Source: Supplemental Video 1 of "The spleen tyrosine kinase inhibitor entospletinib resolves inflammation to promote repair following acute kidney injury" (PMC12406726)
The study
The authors clamp the blood supply of one kidney in mice for 30 min and then release it (ischemia-reperfusion injury), give entospletinib or vehicle, and examine inflammation and repair over 14 days.

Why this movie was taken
It is the vehicle (DMSO) condition, without drug, of an intravital imaging comparison of leukocytes in the injured kidney. A LysM-gfp/gfp reporter mouse, pretreated with vehicle, was anaesthetised 24 h after injury and its exteriorised kidney filmed by multiphoton microscopy. Bright green: GFP+ cells, mainly neutrophils and monocytes. Blue: Qtracker 655, injected into the tail vein to show capillaries. Dark green: tubule autofluorescence. Single panel; the printed clock runs from 0 to about 4 min 4 s, with about 41 distinct images (roughly 6 s apart, inferred). Scale bar 25 µm.

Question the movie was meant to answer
Where are the GFP+ leukocytes relative to capillaries and tubules in the injured kidney of a vehicle-treated mouse, and how do they behave over a few minutes?

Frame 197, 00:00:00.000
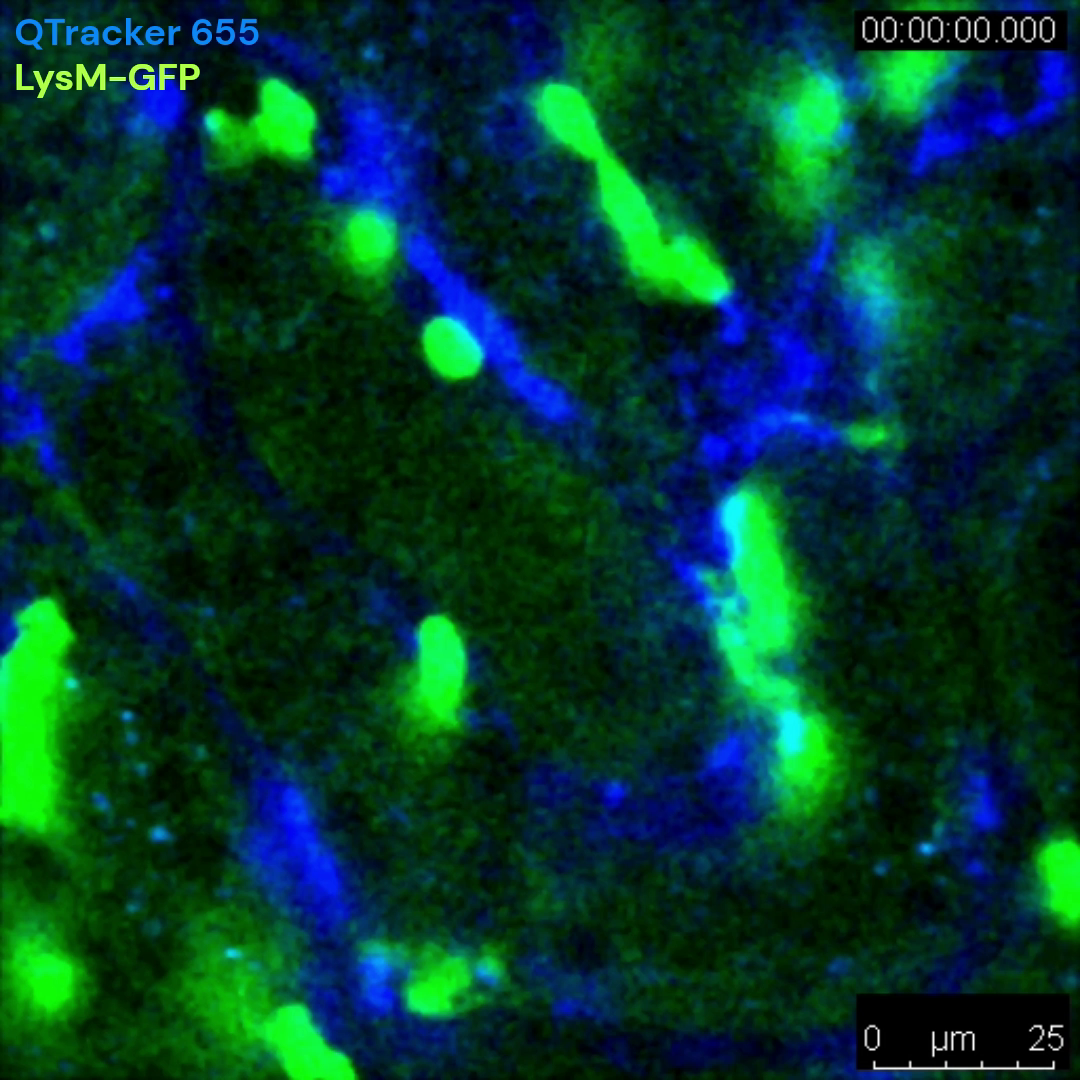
This kidney, probably in its cortex, is a tight packing of tubules, seen here as broad, dimly autofluorescent areas, with peritubular capillaries threaded through the narrow spaces between them. Those capillaries normally supply oxygen to the transporting epithelium and carry away what it reabsorbs. In uninjured mouse kidney cortex, patrolling monocytes crawl along their inner wall but crawling granulocytes are not reliably seen [PMC3898614]. After ischemia-reperfusion, stressed tubule and endothelial cells release danger signals and chemokines and display adhesion molecules; in other studies neutrophils accumulate within the first day, with monocytes joining them. The movie asks whether, without SYK inhibition, these cells flow past, adhere, crawl or leave the vessels.

At 24 h the tissue is already heavily infiltrated: more than a dozen LysM-GFP+ cells or groups occupy a field about 150 µm wide, nearly all along the seams between tubules. Compact cells about 8 µm across abut a Qtracker-filled capillary, while strands about 40 µm long, too long for one ordinary leukocyte, are probably several cells lined up in a vessel or along its wall. Qtracker is patchy and often stops where GFP+ cells begin, as expected if leukocytes displace plasma or plug capillaries, though vessels leaving the optical plane would look similar. Overlap of the two signals marks close contact, but one optical section cannot separate intravascular from perivascular cells, and motion is still unknown.

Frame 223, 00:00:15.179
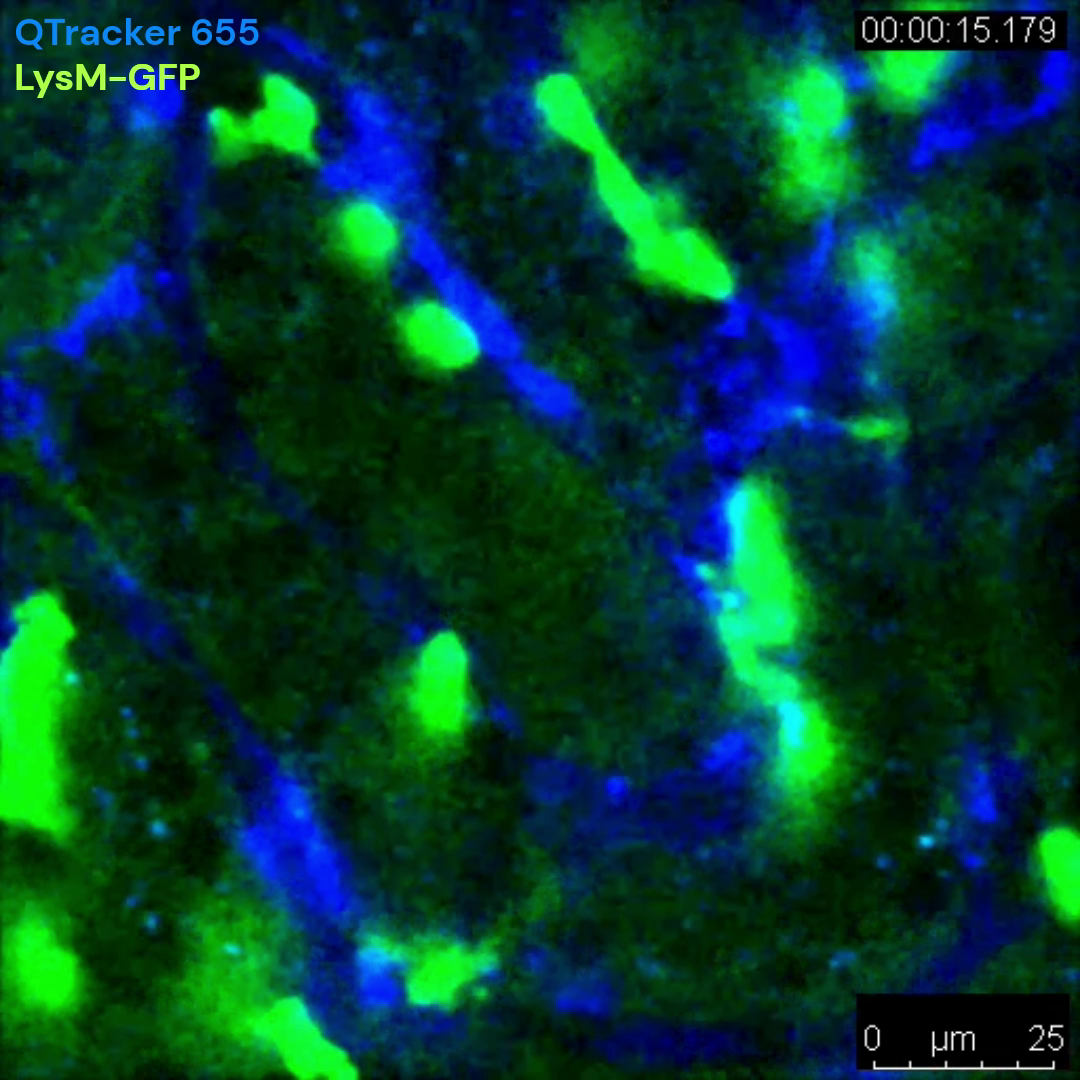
Nearly every LysM-GFP+ cell is held in place rather than carried by blood: the same cells and strands are in the same seams 15 s later, whereas freely flowing leukocytes would probably have crossed this field in a second or so. That points to firm adhesion, physical trapping or residence just outside the vessel, and favours retention over passing traffic.

Held cells are not inert. The compact cell beside the straight capillary keeps its contact with the vessel while its opposite side extends about 3 µm toward the neighbouring tubule, turning it from a compact oval into a broader one. Probably actin is pushing out a leading edge while the cell stays anchored, as in leukocytes starting to crawl, but a slight focus shift could contribute, and this is not yet evidence of exit. The lower central cell, whose tip lay along a thin capillary, has already drawn that tip back by about 3 µm, more than the whole tissue moved. The elongated strand also changes outline, with a small bulge appearing along its side, while its ends barely move. Qtracker remains patchy around these cells, with no clear opening of a blocked segment.

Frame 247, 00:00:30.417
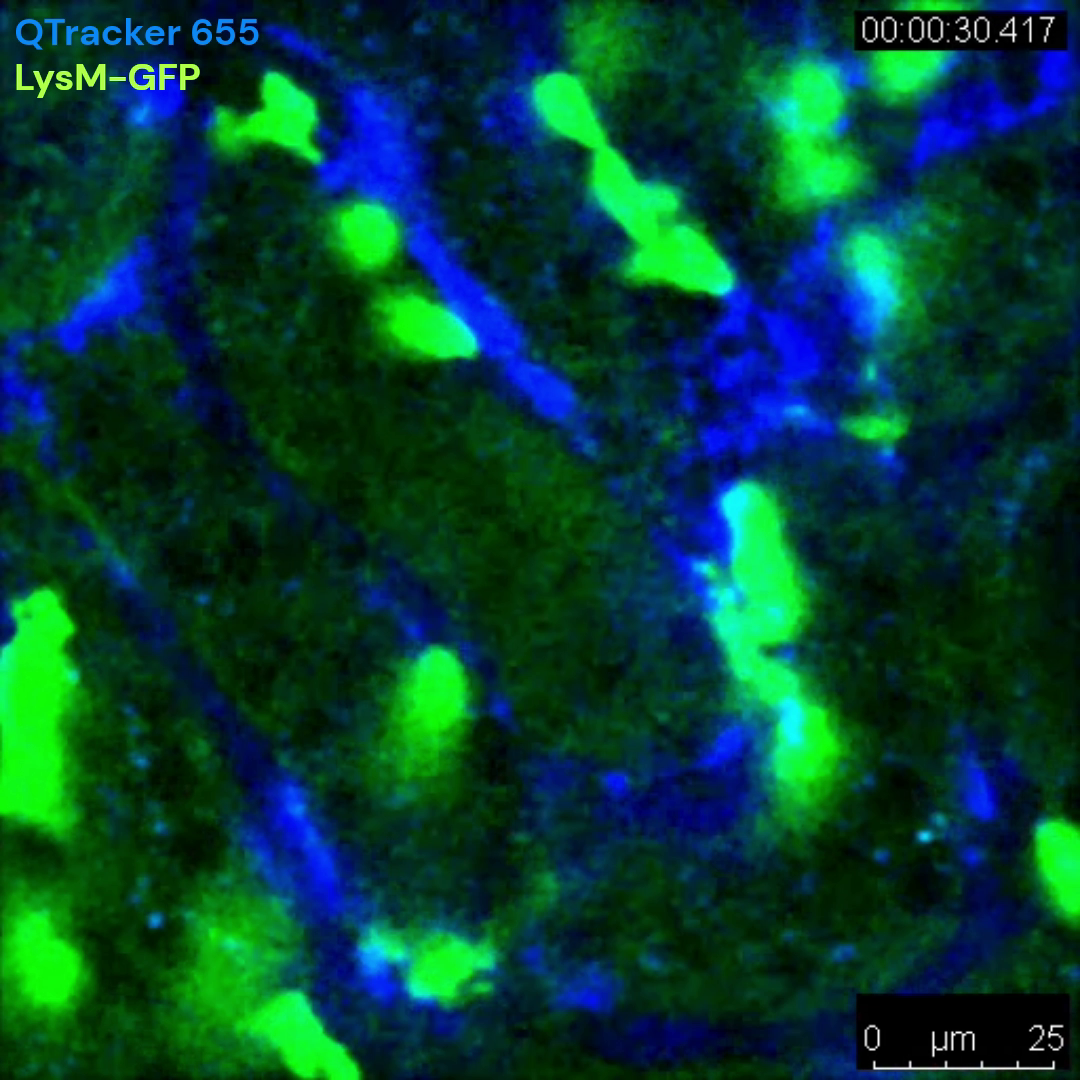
The compact cell beside the straight capillary is still stretching: its far side has advanced another 3 µm or so away from the vessel, making it about 15 µm long, while its narrowed end stays on the capillary edge. Continued growth in one direction makes active, actin-driven protrusion more likely than a focus shift. The front moves at roughly 12 to 14 µm/min, within the 10 to 16 µm/min reported for monocytes crawling along endothelium [PMC3898614]. The cell may be heading into the interstitium or along a vessel branch out of view; without a marked vessel wall, exit is unproven.

The strand now shows a clear waist and lobes on its lower part, supporting several cells in line that are reshaping without dispersing.

The lower central cell's vessel-facing end has drawn back another 2 to 3 µm, and Qtracker has more than doubled in area in the thin capillary just beyond it. Perhaps plasma is filling space the cell gave up. In the vessel at lower left, the bright plasma column has narrowed, probably from passing blood cells or a small depth change.

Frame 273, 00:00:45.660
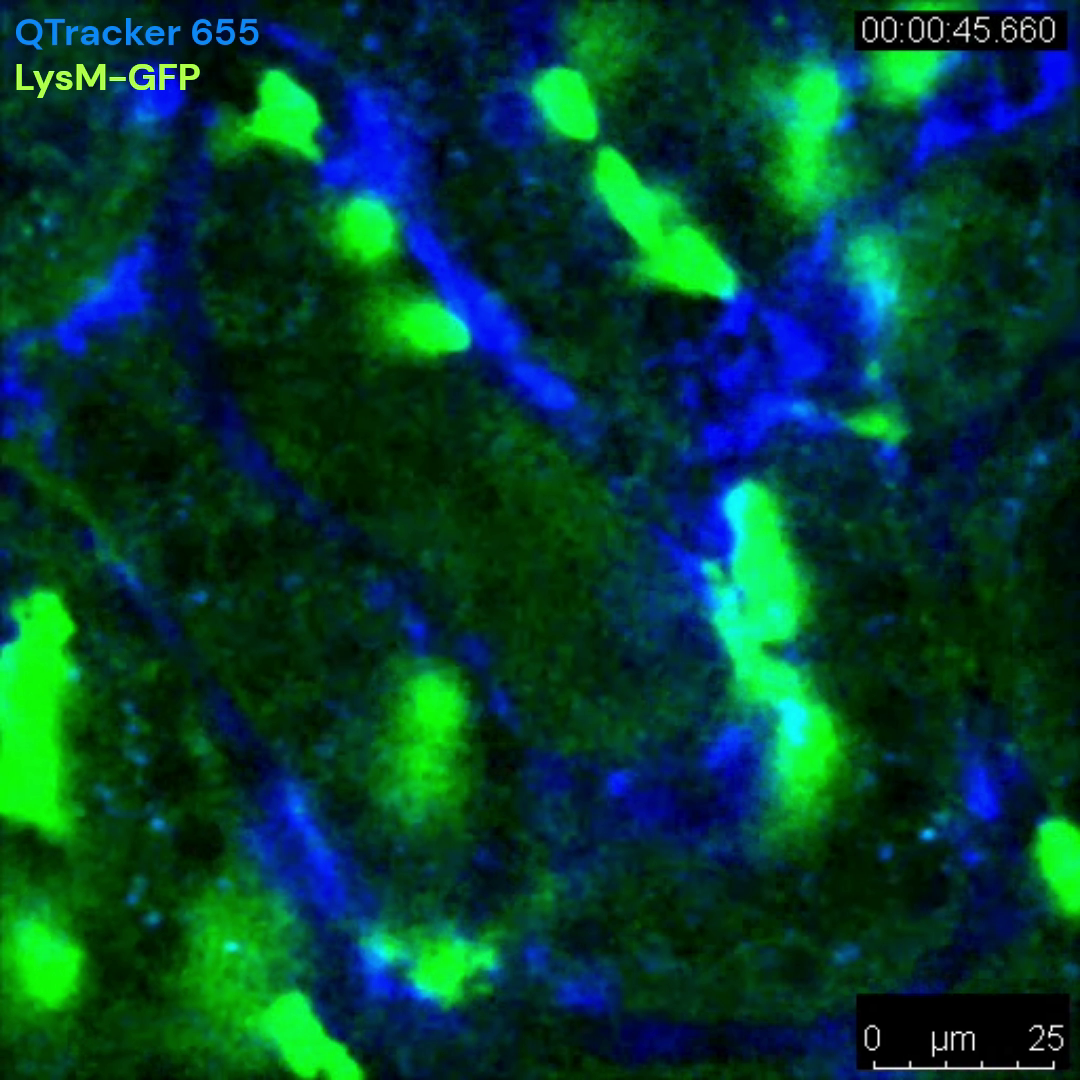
The strand between tubules is resolving into separate leukocytes: its uppermost LysM-GFP+ cell has parted from the one below by a gap of about 2 µm, strongly suggesting that this is a file of cells. The thin bridge between them was probably a trailing tail or contact that has let go or slipped out of the plane. Both stay in the same seam, so they shift locally without being swept away.

The compact cell beside the straight capillary no longer advances: its far part has dimmed and blurred but remains where it had reached, and its vessel end stays put. The cell has therefore paused at full stretch, perhaps with its front tilting out of the section, rather than retracting.

The lower central cell's vessel-facing end has withdrawn another 3 µm as its opposite, blurred end brightens and lengthens, suggesting its body is sliding away along or out of the optical section. Plasma in the nearby capillary remains patchy. Because several cells blur together, a small depth shift may contribute. The large clusters barely move, consistent with lasting retention.

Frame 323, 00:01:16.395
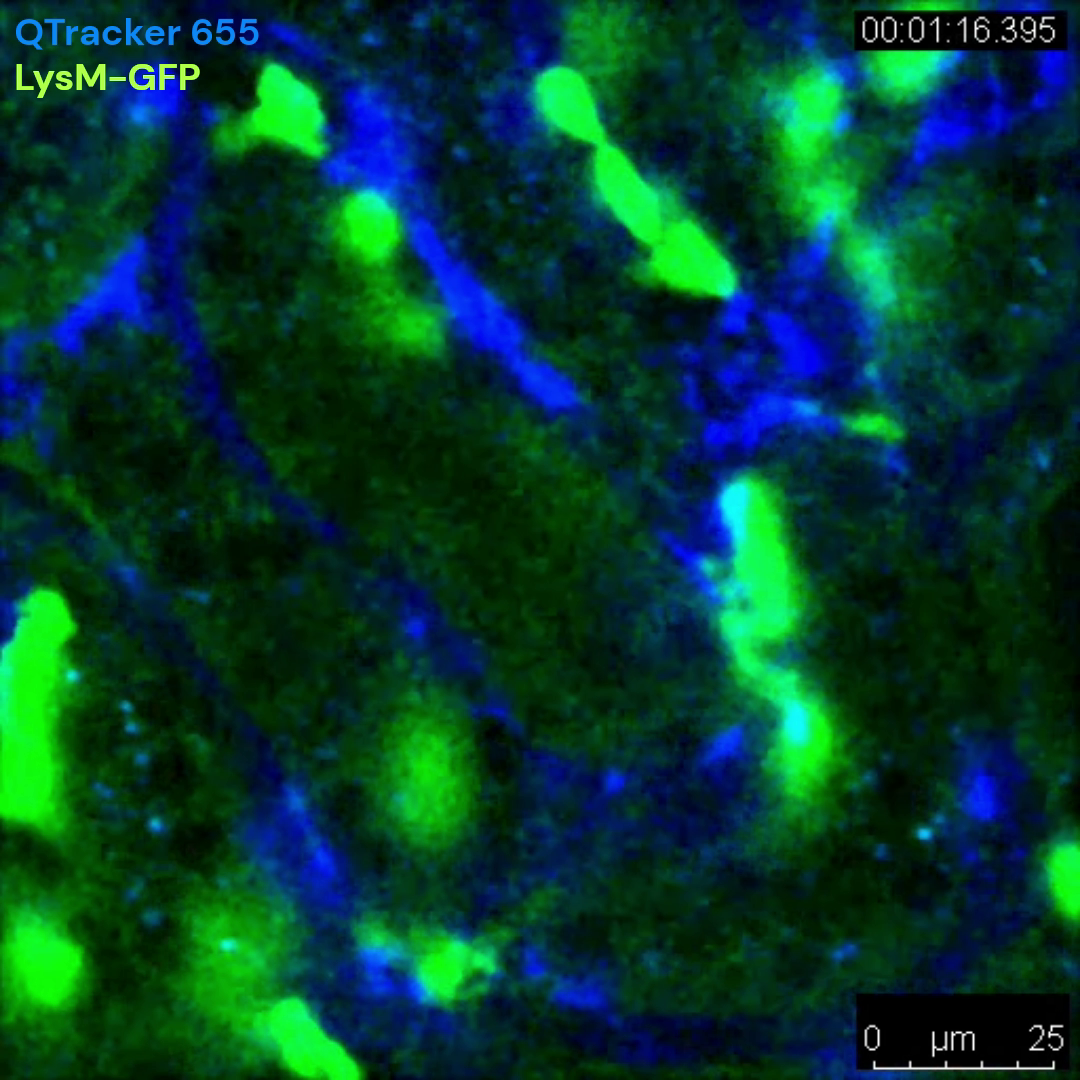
Individual LysM-GFP+ leukocytes are changing their contacts with the capillary wall and with each other, and some are now travelling. The compact cell beside the straight capillary is probably crawling off the vessel edge: its blurred far part stays where it had advanced, while its vessel end, near Qtracker at first, has now drawn in by about 4 to 5 µm. Front extension followed by rear retraction means the early stretching was the first half of a step, not a passing probe. The cell also leaves the sharp plane, while its round neighbour stays sharp, so a whole-field focus shift is an unlikely explanation; exit from a vessel is still not shown.

The lower central cell has withdrawn about 7 µm more from its capillary and is a blur.

Beside the broad Qtracker-filled plexus between the file and the large cluster, one of two blurred cells sends its leading end toward the other, and a bridge of signal now joins them.

In the file between tubules, the top cell again touches the one below through a narrow neck, so their parting was temporary, perhaps a tail regrowing or returning to the plane. The large cluster's waist has thinned to a twisted bridge, yet both lobes stay anchored.

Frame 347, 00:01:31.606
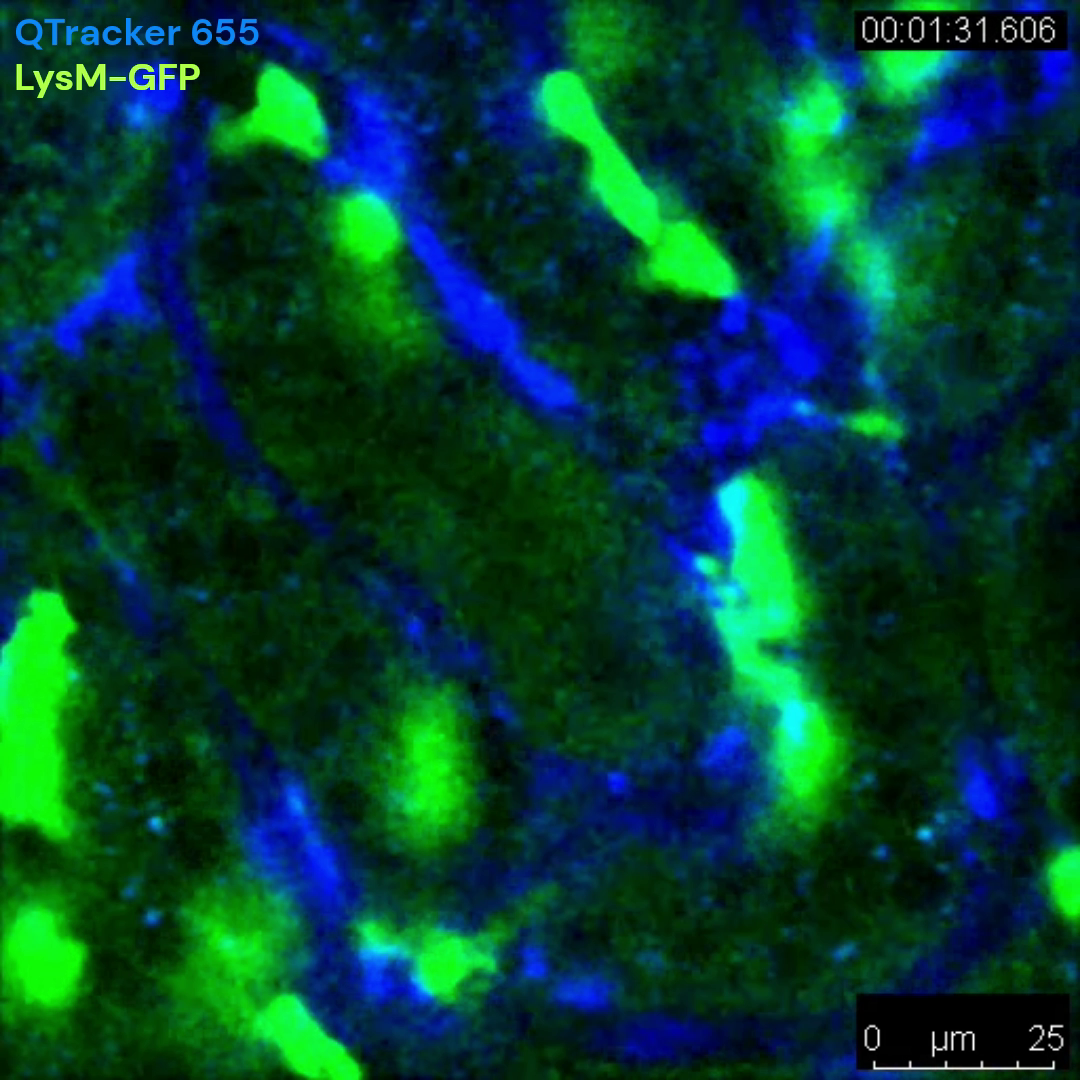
LysM-GFP+ leukocytes keep remodelling, and one has completed a short move. The compact cell that sat beside the straight capillary has cleared its starting place: its rear has followed its front, leaving the cell as a haze close to its round, stationary neighbour, about 10 µm from where its vessel end had been. This fits crawling along the seam and in depth, but whether inside or outside the vessel remains unknown.

In the file between tubules, the narrow neck has filled into a broad link as the top cell slims, as if its body were stretching toward the cell below. The lower end of the file stays fixed. In the large cluster the bridge has broadened again beside a dark notch, so its earlier thinning did not lead to separation; GFP brightened across the field, so part of this may be depth. At the plexus edge, the two blurred cells remain close, and the far end of the approaching one begins to draw in.

In the lower-left capillary, the Qtracker column has widened while a dim stretch farther along it has become interrupted. Shifting blood cells within a still-perfused vessel could do this, as could a slight depth change; neither flow direction nor relief of a blockage is shown.

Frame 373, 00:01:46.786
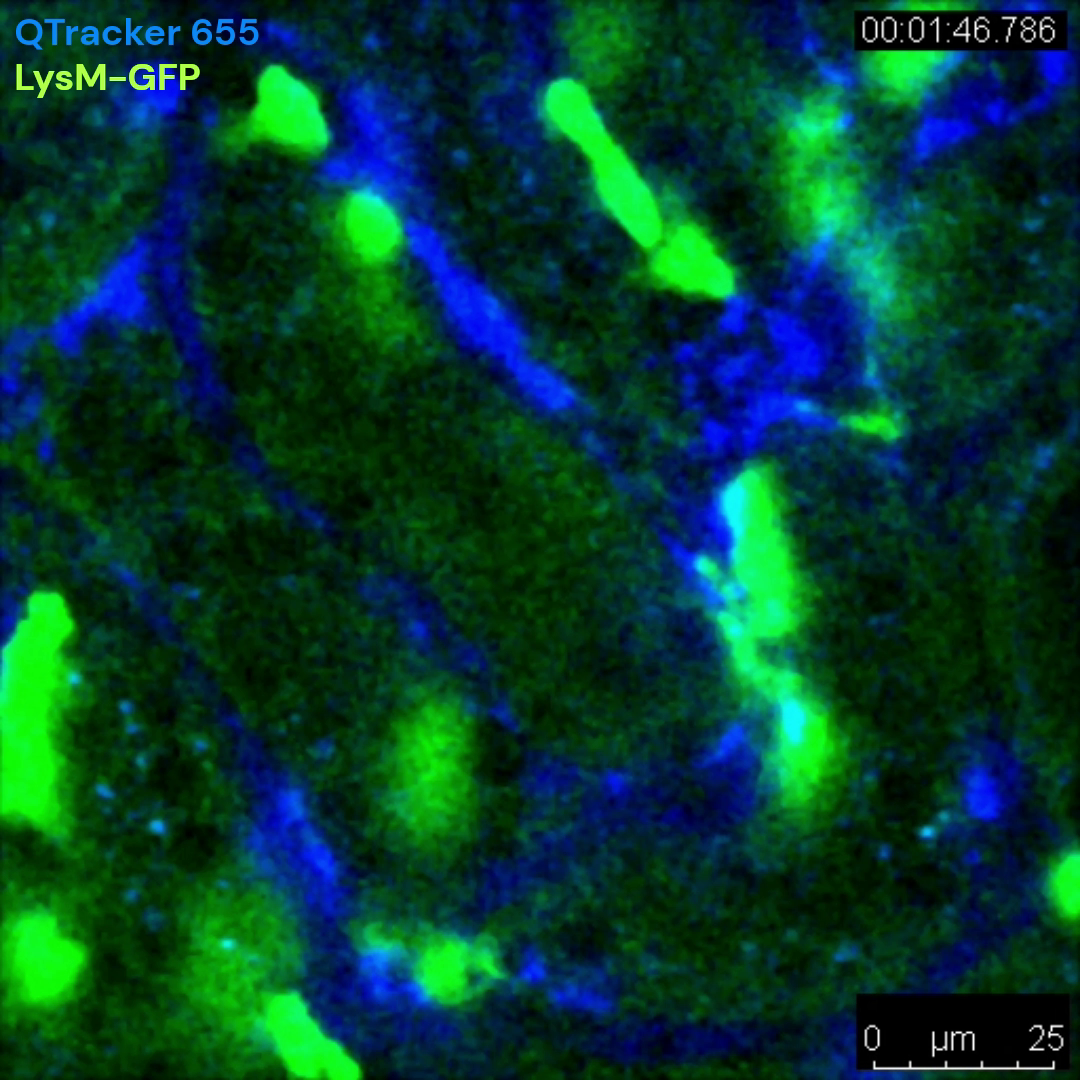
Most LysM-GFP+ leukocytes remain held in the same seams, but the blurred cell at the plexus edge is now moving bodily: its rear has advanced about 3 µm toward its neighbour while its front keeps contact. Rear retraction behind a lengthened front fits crawling along the capillary seam.

In the file, the two upper cells, which were separate a minute ago, now meet so broadly that they form one smooth rod about 27 µm long, too long for one ordinary leukocyte. A notch still marks the contact with the third cell. This fits cells pressed together along a narrow channel, though nothing shows the file advancing. The small branched cell near the lower end of the lower-left capillary shows only a faint trace of its thin process; nearby blurred cells also dimmed, so a slight depth change is likelier than retraction.

Qtracker now traces the interrupted stretch of the lower-left capillary as a thin, continuous line, and a faint line also extends from the straight capillary toward the large cluster. These gaps were therefore not fixed blockages in view: plasma probably refilled them as blood cells shifted, or the vessels re-entered the plane. The cluster itself stays anchored, with its bridge thinner again.

